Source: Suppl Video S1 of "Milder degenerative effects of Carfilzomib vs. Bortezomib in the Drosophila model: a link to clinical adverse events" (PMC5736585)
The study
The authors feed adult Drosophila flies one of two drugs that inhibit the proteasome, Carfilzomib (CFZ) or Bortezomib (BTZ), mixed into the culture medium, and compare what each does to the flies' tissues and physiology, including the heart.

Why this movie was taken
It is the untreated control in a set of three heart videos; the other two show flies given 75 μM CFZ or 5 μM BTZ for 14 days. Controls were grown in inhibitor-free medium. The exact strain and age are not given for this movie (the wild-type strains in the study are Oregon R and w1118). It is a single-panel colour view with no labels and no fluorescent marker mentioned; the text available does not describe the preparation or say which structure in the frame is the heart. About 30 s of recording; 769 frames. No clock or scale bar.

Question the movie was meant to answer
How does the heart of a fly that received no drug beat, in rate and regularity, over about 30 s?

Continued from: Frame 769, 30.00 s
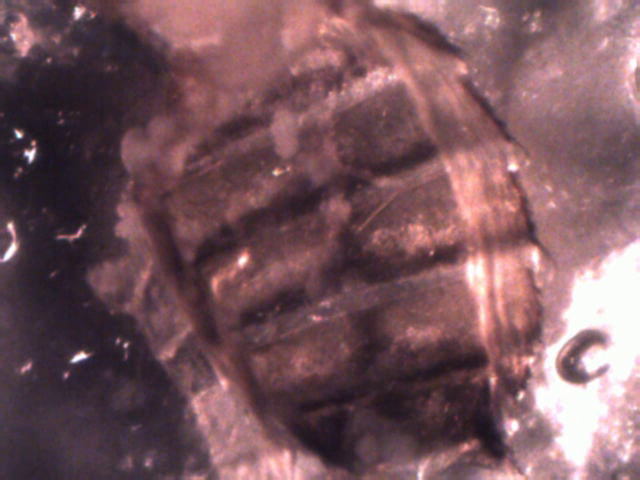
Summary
The adult fly heart is a dorsal muscular tube. Calcium-driven actin-myosin shortening narrows it and pumps hemolymph mainly headward, while elastic recoil and the suspending alary muscles help it reopen. In this apparently opened abdomen the tube wall is unresolved, so attached midline tissue, probably fat body, serves as an indirect indicator.

That tissue beats from the first second to the last. In each excursion the soft tissue beside the anterior fat-body lobe slides over the neighbouring tergite's dotted margin, a narrow column gathers one segment behind, and all of it springs back within about 0.1 s. Examples are the displaced views at 5.62, 10.39, 15.23 and 30.00 s and the resting views at 0.00, 10.47 and 18.98 s. The resting position does not change, so there is no contracture. The brief displacement is probably systole, because the tissue spends about 60% of the time near rest.

Between about 10.3 and 11.5 s the whole preparation shifts and blurs, then settles with focus nearer the dorsal cuticle; a smaller disturbance comes at 28.2 s. Both are a knock or refocus and not heart activity. The oblique strand changes only with that focus and does not move with the beat.

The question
The movie answers the rate approximately. About 110 clear excursions in 30 s give roughly 3.6 per second, and between about 2.8 and 4.3 per second in most stretches of a few seconds, with brief runs near six, as at 19.69–20.47 s. Images come about every 0.08 s and most excursions fill only one, so some beats could be missed and the true rate may be higher. Elsewhere, opened and denervated hearts of young flies beat at 1–3 per second (PMC5459509) and intact ones at 4–6 (PMC6447591).

Regularity is answered only in part. The beat is sustained, with no arrest: the longest spell without a full excursion is about 0.8 s (7.89–8.67 s) and contains two half-size ones. By contrast, midline beating is absent for more than a third of the carfilzomib-fed fly's movie, so a long standstill would have been noticed here. The spacing, however, varies from about 0.16 to 0.8 s and follows no single clear period. Some variation is probably real, but missed beats and possible uneven image timing add to it, so an arrhythmia score cannot be given.

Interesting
1. Midline tissue in three neighbouring segments moves in the same image, within 0.08 s, throughout the recording. The heart may contract nearly synchronously, or one region may drag connected fat body. Confidence is high for the joint movement and low for its cause. High-speed imaging of a cardiac membrane or calcium reporter could measure conduction along the tube.

2. The beat interval varies even in this undrugged fly, with quick runs (10.39–10.70 and 19.69–20.47 s) and slack ones (7.89–8.67, 17.89–18.59 and 25.86–26.48 s). Diastole may vary while systole stays constant, as in other fly hearts. Confidence is moderate that the beat is uneven and low for the cause. Imaging several control flies at 100 or more images per second would separate true variation from missed beats.

3. The oblique strand and the lateral strip stay still while tissue close by moves several times a second. The strand may be a trachea or nerve fixed to the body wall, or an alary fibre that carries little of each beat. Confidence is high for the stillness and low for the identity. Phalloidin staining would identify it, and cutting it at fixed focus would test whether it bears load.

